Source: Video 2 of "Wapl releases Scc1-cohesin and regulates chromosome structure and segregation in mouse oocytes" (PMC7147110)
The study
Cohesin is a protein complex that holds sister DNAs together and folds the genome; in somatic cells Wapl releases it from chromosomes. The authors delete Wapl in growing mouse oocytes (floxed alleles, Zp3-Cre), after meiotic DNA replication and recombination are complete, and test what Wapl does in meiosis.

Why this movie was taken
It is a representative live recording of a WaplΔ/Δ (Wapl-deleted) oocyte; Video 1 is the Wapl fl/fl control and Video 3 another WaplΔ/Δ example. Fully grown germinal vesicle-stage oocytes were injected with mRNAs for H2B-mCherry (magenta, chromosomes) and 2×EGFP-CENP-C (green, centromeres), then released from the arresting drug IBMX to resume meiosis. The grey channel looks like transmitted light, but the paper does not say. Single panel; confocal stacks of 11 slices, 2 µm apart, every 20 min, with chromosome tracking; played at 5 frames/s. No clock or scale bar is visible in the frames supplied.

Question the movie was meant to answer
How do chromosomes behave and segregate during the first meiotic division in an oocyte without Wapl?

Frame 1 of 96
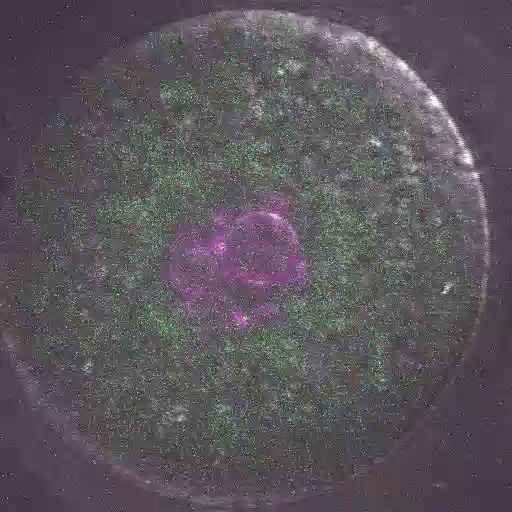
This fully grown mouse oocyte is still in, or only just leaving, its prophase I arrest. H2B-mCherry remains confined to a rounded nucleus within the large cytoplasm, so the nuclear envelope is probably intact. A large nucleolus lies inside, outlined mainly by an unlabelled optical edge; chromatin borders it and spreads through the rest of the nucleus as diffuse signal with a few brighter clumps. A clear chromatin shell around the nucleolus, the surrounded-nucleolus state that in other work marks transcriptionally quiet oocytes competent to mature, cannot be confirmed here. The clumps may be clustered pericentromeric heterochromatin or early condensation. EGFP-CENP-C is mostly a dispersed cytoplasmic haze, so centromeres cannot yet be followed individually.

IBMX kept cAMP high and Cdk1 inactive; its washout should let Cdk1 dissolve the envelope and condense 20 bivalents. In each bivalent, crossovers link the homologs, and arm cohesin containing Rec8 keeps those links in place. An acentrosomal spindle normally aligns the bivalents and moves to the cortex. Separase then cleaves arm Rec8, homologs part, and one set enters a small polar body, while protected centromeric cohesin holds sisters together.

Wapl was deleted after replication and recombination, so defects here should reflect later cohesin turnover. The test is whether cohesin that Wapl would normally release alters chromosome structure, alignment or separation. No chromosome movement can be judged yet.

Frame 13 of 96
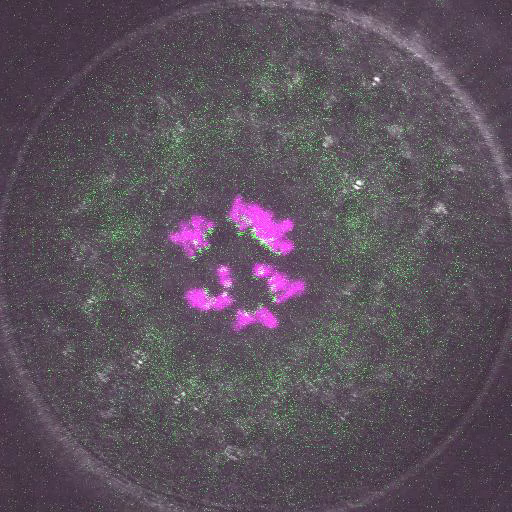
The oocyte has resumed meiosis. Its chromatin first brightens in discrete clumps while the nucleolus-like body persists; then, between about 40 and 60 min, that body disappears and the chromatin contracts into a compact, strongly condensed mass. The nuclear envelope probably broke down in this window as Cdk1 became active, allowing condensin to compact the bivalents.

From about 80 to 120 min the mass opens into separate groups around a widening hollow. CENP-C now marks centromeres along their inner faces, with the arms pointing outward. Other work on mouse oocytes describes this prometaphase arrangement: microtubules first assemble into an apolar, spherical spindle, and chromosomes move over its surface (PMC12457643), here with kinetochores facing in. An unlabelled ball probably fills this hollow, and the surrounding zone cleared of cytoplasmic granules fits spindle assembly.

Loss of Wapl has therefore not prevented meiotic resumption, gross condensation or CENP-C loading. The groups probably each contain several bivalents, so their pairing and cohesion cannot be judged, and no metaphase plate has formed.

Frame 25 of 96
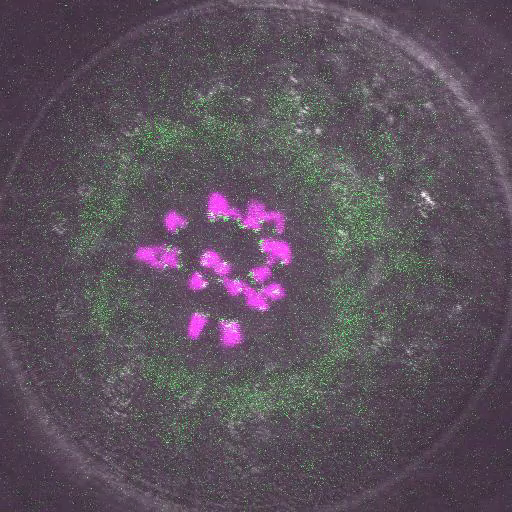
Roughly 3 h after the probable envelope breakdown, this oocyte is still in prometaphase and has not aligned its chromosomes. Between about 120 and 240 min its crowded groups slowly loosen into roughly a dozen or more distinguishable chromatin bodies, spread over a wider area. Most still point their CENP-C-marked centromeres inward and their arms outward, as expected if an unlabelled microtubule ball is still pushing arms out while holding kinetochores close. Late in the interval several bodies lie across the middle, but they may sit above or below the ball rather than be congressing.

In other mouse oocytes the spherical spindle begins to elongate about 2 h after breakdown and does so gradually, stretching bivalents as homologous centromeres are pulled toward opposite poles (PMC12457643). Neither a plate nor clear stretching is visible here, but the study's control oocyte also still has compact, unstretched bodies at this time, so delay is not evident. One-ended centromere signals fit unstretched bivalents or univalents; overlap prevents a reliable count.

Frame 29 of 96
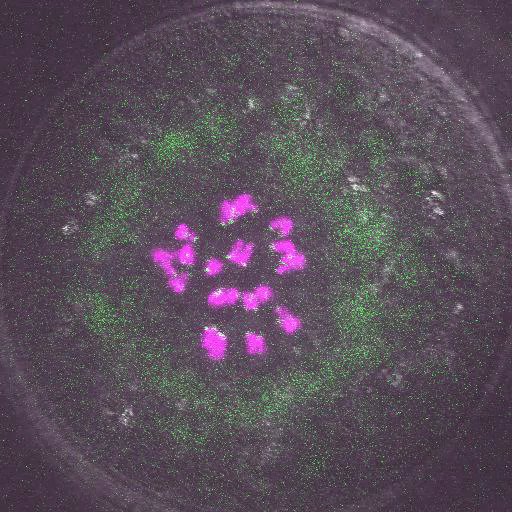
The chromosomes are still moving within prometaphase. Over about 40 min the chain of bodies across the middle breaks up and rearranges, and one body now sits in the former central hollow, while those around the edge mostly keep their CENP-C-marked centromeres facing inward. An arched body and some paired bodies seem to carry CENP-C at both ends. Bivalents whose homologous centromeres are starting to be pulled apart would look like this, but neighbours overlapping in projection could too. Microtubule motors and early kinetochore attachments are probably moving them about without yet imposing a common axis. There is no plate, and no homologs visibly separate.

The oocyte is now nearly 4 h past probable envelope breakdown. In other mouse oocytes spindles become bipolar gradually over these hours, so the lack of a common axis does not by itself mark a delay or a defect in kinetochore attachment.

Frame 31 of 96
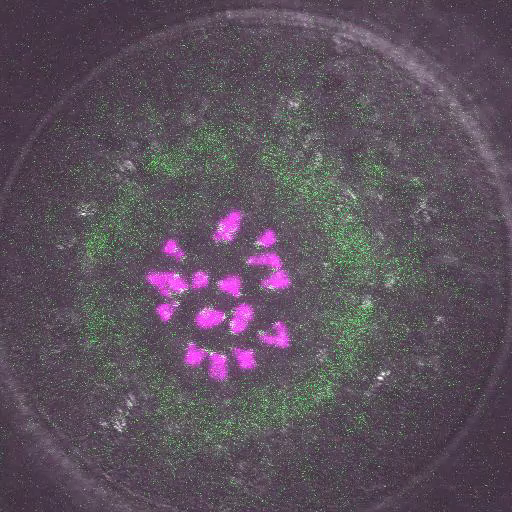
The oocyte is still in prometaphase about 20 min later, and its chromosomes are separating from their neighbours rather than aligning. A bulky body at the edge now appears as two, each with CENP-C on its inner face, so it was probably neighbouring chromosomes lying together rather than one chromosome splitting. The ring persists around several central bodies, without a plate or common axis.

One peripheral body has become a V, with both arms pointing inward and CENP-C clearest at one inner tip. This could be a bivalent whose homologous centromeres face the same side while a chiasma joins them at the outer bend. If so, cohesin is still holding homologs together without Wapl, although a bent single chromosome or overlap is possible. Such inward-facing ends weaken my suggestion that arched bodies with CENP-C at both ends show homologs being pulled apart. Kinetochores are probably still attached mainly laterally to an unlabelled microtubule ball, with little bipolar tension.

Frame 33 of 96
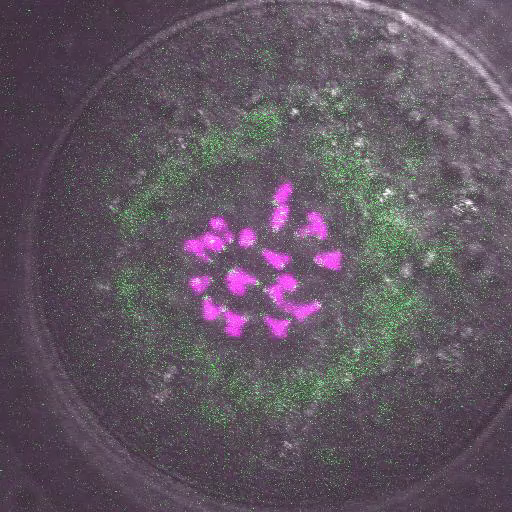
The chromosomes are still in prometaphase about 20 min later, but several now look as though their centromeres are being pulled apart while their arms stay joined. Along one edge of the ring, compact bodies have become Y-shaped, with two CENP-C-tipped points spread toward the interior and a common stem pointing outward. The earlier V-shaped body has probably opened wide, with CENP-C at its free tip, and a central body has become more angular, with CENP-C near two points.

Bivalents would take these shapes if microtubules drew homologous kinetochores along the ball's surface in different directions while chiasmata, held by arm cohesin, resisted. This weakens my earlier reading of little bipolar tension. Mouse centromeres lie near chromosome ends, so a univalent with its sister centromeres splayed could also look like a Y, and some shapes may come from overlap.

The pulls share no axis and no plate has formed, so the spindle is probably not yet fully bipolar.

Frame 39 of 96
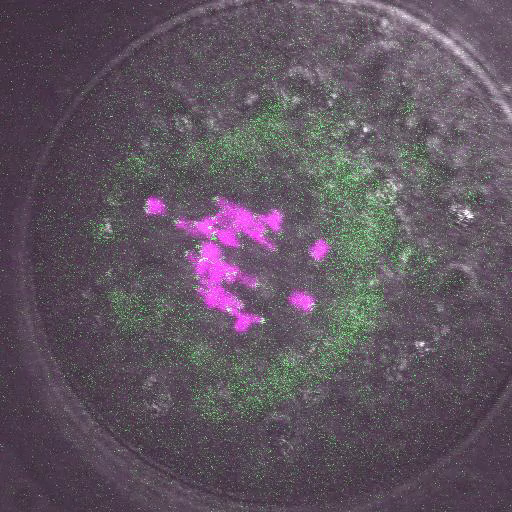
The spindle has probably become bipolar, and over about 60 min it has given the chromosomes a common axis. First the ring breaks into looser groups. Within the next 20 min or so many bodies become long and nearly parallel, several with CENP-C at opposite ends. This is the clearest sign so far of bivalents under tension, with microtubules pulling homologous kinetochores apart while chiasmata and arm cohesin resist, so many homolog links appear to survive without Wapl.

Most chromosomes then gather into a crooked band roughly across that axis, an incomplete attempt at a metaphase plate. Three compact bodies lie away from it, one toward one presumed pole and two toward the other; at least one carries CENP-C on its outward side. They may be unaligned bivalents attached mainly to one pole, or univalents whose homolog link was lost. Projection and overlap prevent a choice. No coordinated anaphase is visible, and without the control Wapl loss cannot be blamed.

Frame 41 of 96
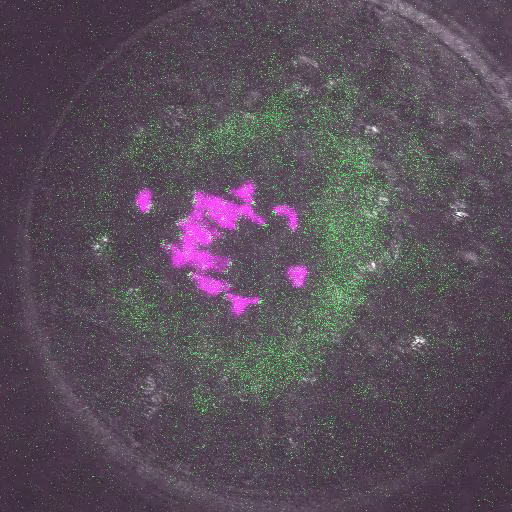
The oocyte is still in prometaphase about 20 min later, but its spindle now seems to hold more chromosomes under two-sided tension. Across the crooked band, several elongated bodies show CENP-C at opposite ends. At its two extremities, triangular bodies have CENP-C-marked points drawn apart from a shared bulk, as expected of bivalents whose chiasmata and arm cohesin resist the pull on homologous kinetochores.

One of the two compact outliers on the same side of the band has probably become the arched body now nearer to it, with CENP-C at both ends. If so, it was more likely an unaligned bivalent than a univalent, although its bend suggests it is not yet fully stretched along the axis.

The other two outliers remain compact. CENP-C on the one at the opposite side no longer faces outward, so that chromosome may be turning as it changes attachments. The band has bowed rather than tightened into a plate, and no anaphase is visible.

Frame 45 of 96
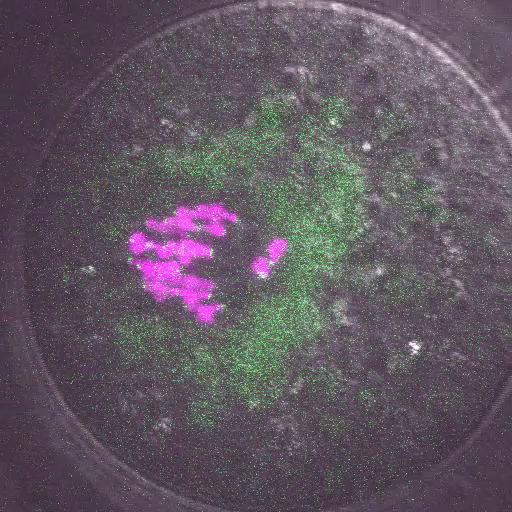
The spindle is probably lining up most chromosomes more consistently along one axis, but congression is still incomplete after about 40 min. The crooked band first loosens, then becomes several nearly parallel rows of elongated bodies, many with CENP-C at their pole-facing ends. This fits bivalents held under tension, with surviving chiasmata and arm cohesin resisting the pull. The compact chromosome that lay alone on one side is no longer isolated; it has probably joined that edge of the group.

On the opposite side, two compact bodies come almost into contact but stay outside the group. The arched body may have rounded up into one of them, or may have joined the band while another chromosome left; if it rounded up, my case for it being a bivalent is weaker. The two could be unaligned bivalents or univalents, including former partners, and CENP-C does not settle which. The main group also sits somewhat closer to the nearest cortex, possibly early spindle migration. No coordinated anaphase has begun.

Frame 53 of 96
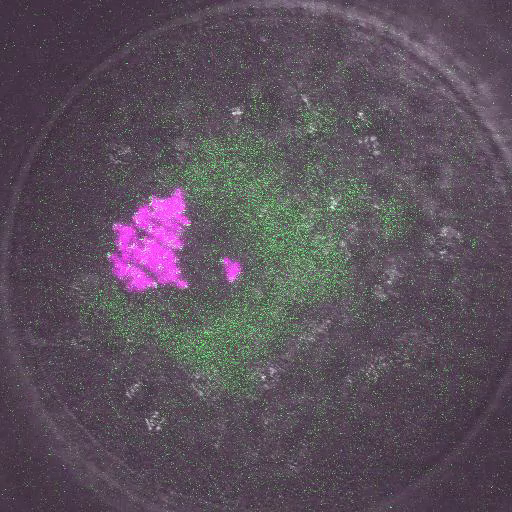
The spindle is gathering most chromosomes into a tighter group, but congression remains incomplete about 80 min later, roughly 8 h after probable envelope breakdown. The two outlying bodies are replaced by a curved chain reaching toward the main group, and 20 min later none stands apart on that side. The parallel rows then shorten and close into a thick, crooked block, as expected if balanced pulling brings bivalents toward a plate. CENP-C signals lie along both faces and within the block, so not all centromeres are aligned.

One small triangular chromosome now lies alone on the interior side, inside the cleared zone that probably marks the spindle. A dim body nearby 20 min earlier could be it emerging from the edge of the imaged depth, so the outliers may have been out of view rather than aligned. It could be an unaligned bivalent or a univalent.

The group's centre shifts further from the oocyte's centre, from about 38 to 46% of its radius, while its outer edge comes only slightly nearer the cortex. Closing up of the interior side explains part of this, but slow spindle migration is probably continuing. Homologs have not visibly entered anaphase.

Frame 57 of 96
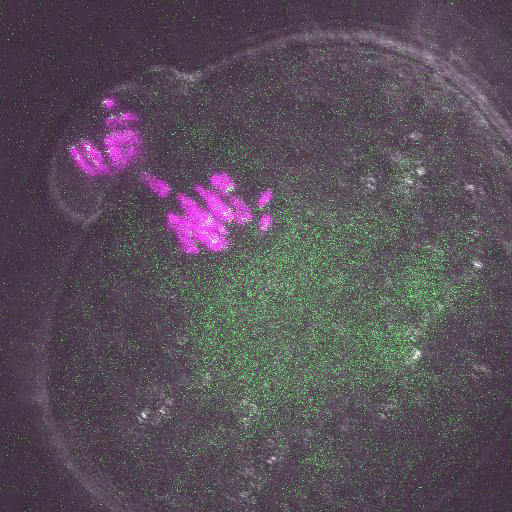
The oocyte has entered anaphase I and is pushing out its first polar body. The chromatin is still one block 20 min into this interval; within the next 20 min it is in two groups, one inside a cortical bulge with a narrowing neck. Separase has probably cleaved arm cohesin, so most homologs can part without Wapl. Elongated chromosomes in the oocyte set carry CENP-C mainly toward the interior pole with arms trailing, as expected of kinetochore-led movement.

Segregation looks uneven. One chromosome lags between the sets near the neck, perhaps pulled both ways or with homolog links slow to resolve. The lone triangular chromosome was still unaligned when last seen before separation, so the checkpoint probably did not block anaphase, as known for mouse oocytes with a few misaligned chromosomes. Two small bodies now lie at the interior pole; they could be that chromosome's separated sister chromatids, if it was a univalent, or two small whole chromosomes. Abscission is not evident.

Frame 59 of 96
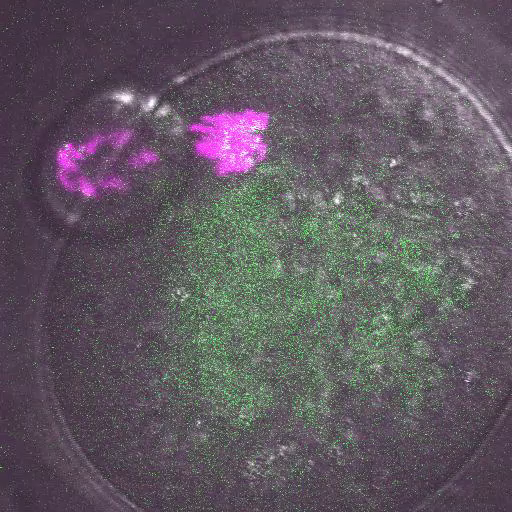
The oocyte has moved into late anaphase or telophase I about 20 min later, with two chromosome sets now separated by a chromatin-free gap. The lagging chromosome no longer lies between them: it has probably become the body on the neck-facing side of the polar body set, or the finger projecting from the oocyte set. Either way, any remaining homolog links were probably resolved, so lagging was transient rather than a lasting bridge.

In the oocyte, the chromosomes have drawn into a dense block with CENP-C enriched toward the interior pole and arms pointing back toward the polar body. The two small bodies at that pole have probably joined the block, leaving open whether they were sister chromatids. The polar body's chromosomes form a looser horseshoe. Its dimmer, thinner H2B signal could mean unequal segregation, but depth could explain it.

The oocyte set now lies closer to the cortex beside the neck, through spindle rotation or oocyte rolling. Abscission cannot be confirmed.

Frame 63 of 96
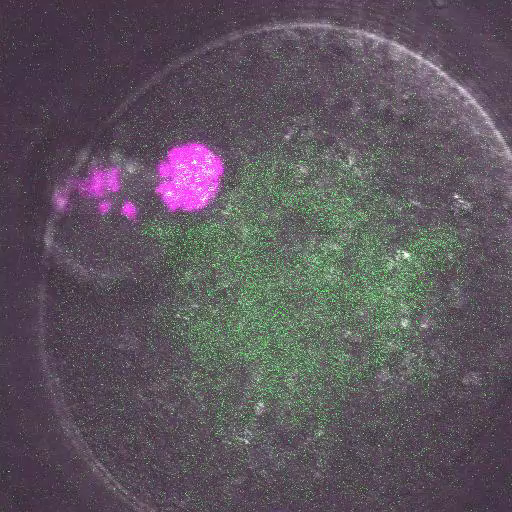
The oocyte is passing from late anaphase or telophase I toward meiosis II, keeping its chromosomes condensed in one compact mass. Over about 40 min the trailing arms draw in, first leaving a short finger and then a rounded, lobed body. CENP-C, earlier enriched toward the interior pole, is now scattered across it. This fits release of anaphase pulling forces and reorganization of the spindle, but an end-on view of the set would look similar. No meiosis II plate can be identified, and sister cohesion cannot be judged.

The polar body's chromosomes have broken from a horseshoe into several separate clumps, with no single compact set. They could be individual chromosomes or small groups. Their lower H2B signal still cannot establish unequal segregation.

The polar body outline now overlaps the oocyte's, and the two chromosome sets lie about a third closer in projection, mainly because the oocyte set has moved toward the polar body's. The moving outline suggests the oocyte rolled so that the polar body passes above or below it, but spindle rotation could have added to the approach. The polar body's curved boundary persists, so reabsorption is not evident, though abscission remains unproven.

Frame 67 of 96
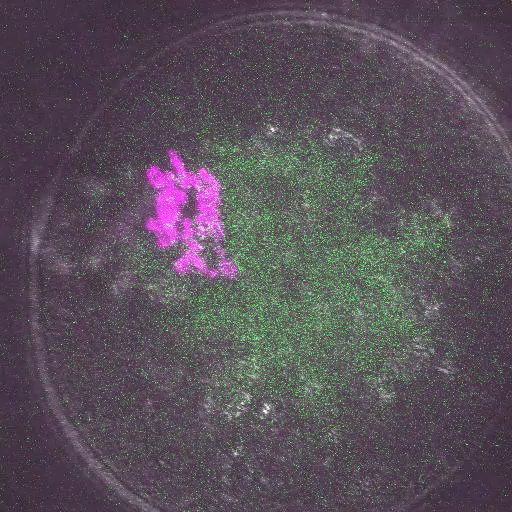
The oocyte has probably entered prometaphase II: over about 40 min its compact set opens into distinguishable chromosomes. The mass first becomes larger and ragged, then separates into two uneven rows around a gap, with limbs projecting at the ends. The chromatin stays condensed, as expected when Cdk1 activity rises again without an interphase. A forming, unlabelled meiosis II spindle is probably spreading the chromosomes.

The rows need not be separated sisters. CENP-C shows no clear opposed arrangement, and a ring of chromosomes around a spindle seen side-on would look similar. An X-shaped body could be sisters with open arms held near their centromeres or overlapping chromosomes, so sister cohesion remains uncertain.

The polar body's chromatin dims to one faint clump, then is no longer distinguishable, while its outline fades to a grainy patch beside the cortex. Rolling out of the imaged depth is likely, since that patch stays where the polar body was. Reabsorption, which I called not evident, cannot be strictly excluded; its chromosomes could then have contributed to the spread set.

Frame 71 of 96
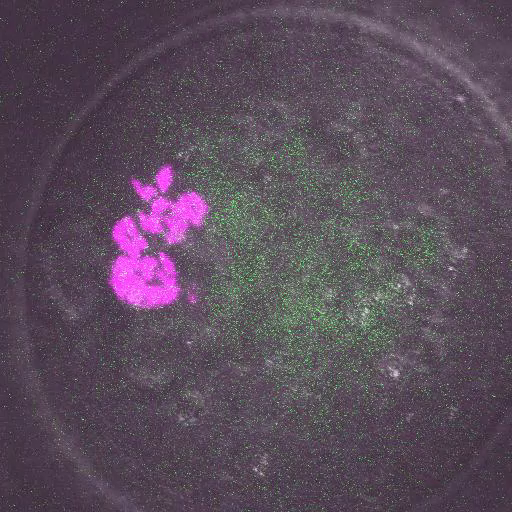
The oocyte is still in prometaphase II about 40 min later, and the second chromosome set has probably come back into view over or beside its own. The two uneven rows first break up: a C-shaped group lies toward the cortex, while separate chromosomes spread around it and one body lies well away at each end. Within the next 20 min or so, a dense, hollowed mass stands out, with other bodies strung out beside it and one small, faint body near its interior edge.

The total H2B signal in view rises by about two-thirds across this interval, much more than one chromosome set should gain by rearranging. The dense mass is therefore probably the polar body's chromatin, rolled back into the imaged depth or, less likely, returned by reabsorption. The strung-out bodies are then the oocyte's own, not yet ordered into a plate, as expected while an unlabelled spindle is still organizing. How far the oocyte's own chromosomes have scattered cannot be judged while the two sets overlap.

The smallest bodies could be single chromatids that lost sister cohesion, or intact sister pairs seen end-on or partly out of depth; CENP-C is too indistinct to decide.

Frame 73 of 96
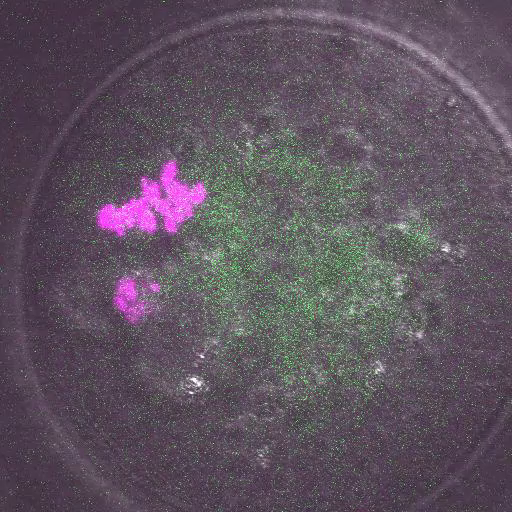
The oocyte is gathering chromosomes into an early, untidy meiosis II plate, about 20 min after they lay strung out. The separate bodies have closed into one crooked band, about twice as long as it is wide, with several limbs sticking out along both sides, as expected if an unlabelled spindle has become more bipolar and congression has begun. The band runs inward from near the cortex, which would fit a spindle lying roughly parallel to the surface, as in other mouse oocytes. CENP-C is too indistinct to show whether sister kinetochores face opposite poles.

The dense hollowed mass has given way to a smaller, dimmer cluster of clumps, separated from the band by a chromatin-free gap. It resembles the polar body's chromatin seen earlier, which supports the mass having been that set. Its dimming is probably depth again. Some of its chromosomes could instead have joined the band, or remain unaligned; no complete polar body boundary is visible to decide, so reabsorption stays possible.

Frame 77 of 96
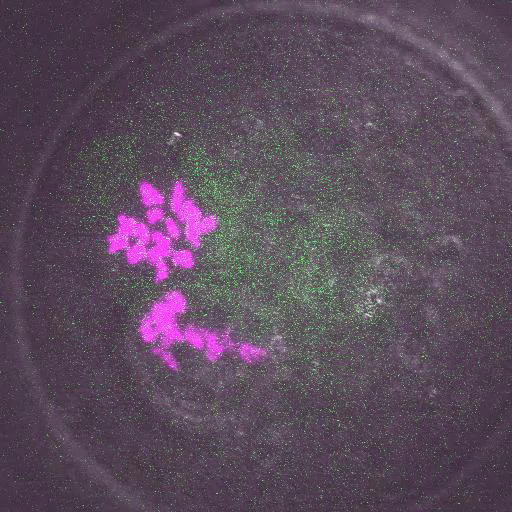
The oocyte's meiosis II plate has probably turned toward a face-on view over about 40 min, opening from a band into a rosette of a dozen or so distinguishable bodies around small gaps. The set becomes much wider across while its long dimension shrinks slightly, as a tilting disc would; the study's control oocyte also passes from a side-on band to a gapped rosette in meiosis II. This weakens my reading of a spindle lying parallel to the surface. Loosening of the plate through unstable attachments is the alternative, and this rosette is less round and regular than the control's. The smallest bodies could be single chromatids, but CENP-C is too indistinct to test sister cohesion.

The second set, probably the polar body's, first reappears as a bulky mass, then stretches into a chain of bodies reaching inward. It is now nearly as bright as the oocyte set and about two-thirds as extensive, so its earlier dimness was probably depth and should not count toward unequal segregation. A small body between the sets 20 min earlier is no longer separate and could have joined either. A faint curved outline beside the chain may be the polar body's boundary, which would favour retention over reabsorption.

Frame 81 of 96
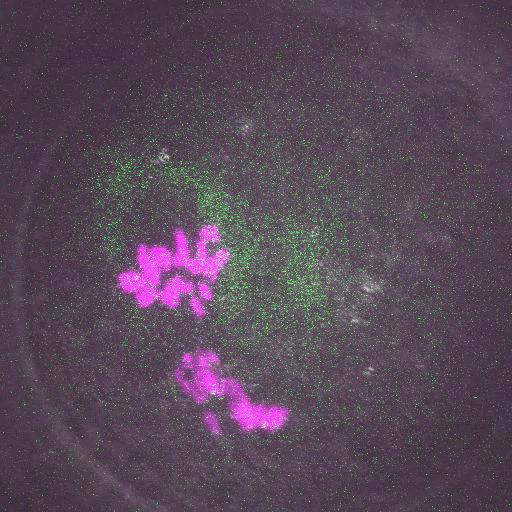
The oocyte probably remains in meiosis II with a loosely ordered plate that is turning back toward side-on view over about 40 min. The rosette persists for the first 20 min as closely spaced bodies, then flattens into two uneven rows around a narrow gap, with limbs projecting outward. An area low in EGFP haze lies beside the band, bordered by an arch of brighter cytoplasm, as expected if an unlabelled spindle excludes cytoplasmic material. This favours tilt over collapse of the plate in my last note, although the gap and two small bodies at its edge suggest incomplete alignment. The rows need not be separating sisters, and CENP-C remains too indistinct to test cohesion.

The second set divides into two groups and a small detached body, then the groups appear joined again, perhaps only by overlap. Its chromatin stays condensed. Midway, a fuller curved outline surrounds much of it and the gap from the oocyte set widens, favouring a retained polar body over reabsorption.

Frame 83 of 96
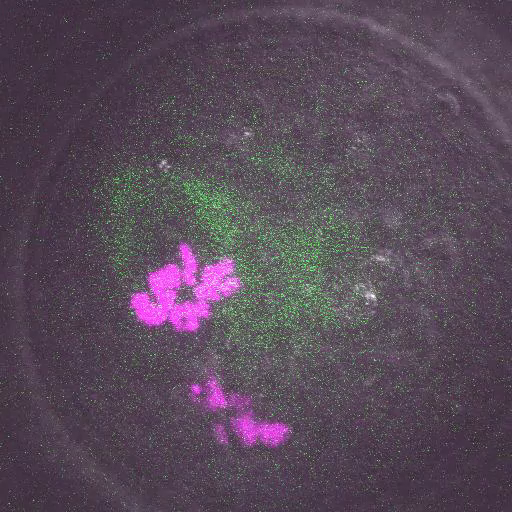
The oocyte's meiosis II set keeps the same overall size and orientation over about 20 min, while its chromosomes shift within it. The two rows draw into a crowded ring around a small gap, and the two small bodies at their edge are no longer separate, so they have probably joined neighbours or lie over them. One elongated chromosome projects into the area of low EGFP haze. That area stays on the same side of the set and the set's outline hardly changes, so a further turn of the spindle is unlikely and these are probably small real movements within a loose plate. The gap need not mean sisters are separating; the study's control oocyte also shows gaps in its meiosis II set. CENP-C remains too indistinct to test sister cohesion.

The second set becomes dimmer and patchier, most clearly in the group nearer the oocyte chromosomes, while the oocyte set stays bright. Its chromatin is probably leaving the imaged depth, although polar body degeneration is possible. No boundary is clear here, so polar body retention gains no further support.

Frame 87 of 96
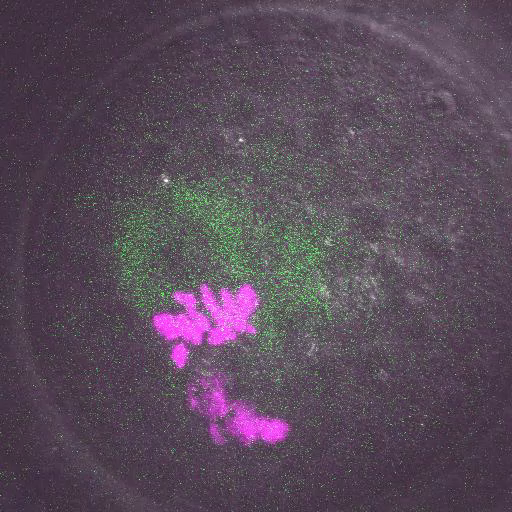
The oocyte's meiosis II chromosomes draw from a ring into a somewhat narrower, crooked plate over about 40 min, within nearly the same overall length. The ring first loosens into more distinct bodies, including a U shape that could be sisters with open arms joined near their centromeres, or two overlapping chromosomes. They then close into a band whose limbs project, nearly parallel, into the low-EGFP area, as expected if an unlabelled spindle is pulling or ordering them. One compact body now stands off from the band's edge, on the side toward the second set. It could be an unaligned chromosome or a single chromatid, or even belong to the second set; CENP-C is too indistinct to tell.

The band and the bright arch beside it shift together toward the second set, which barely moves. This fits spindle drift or partial oocyte rolling, and narrows the gap between sets without showing polar body reabsorption. The second set's inner group brightens, then dims again, so depth explains its fading better than the degeneration I raised earlier.

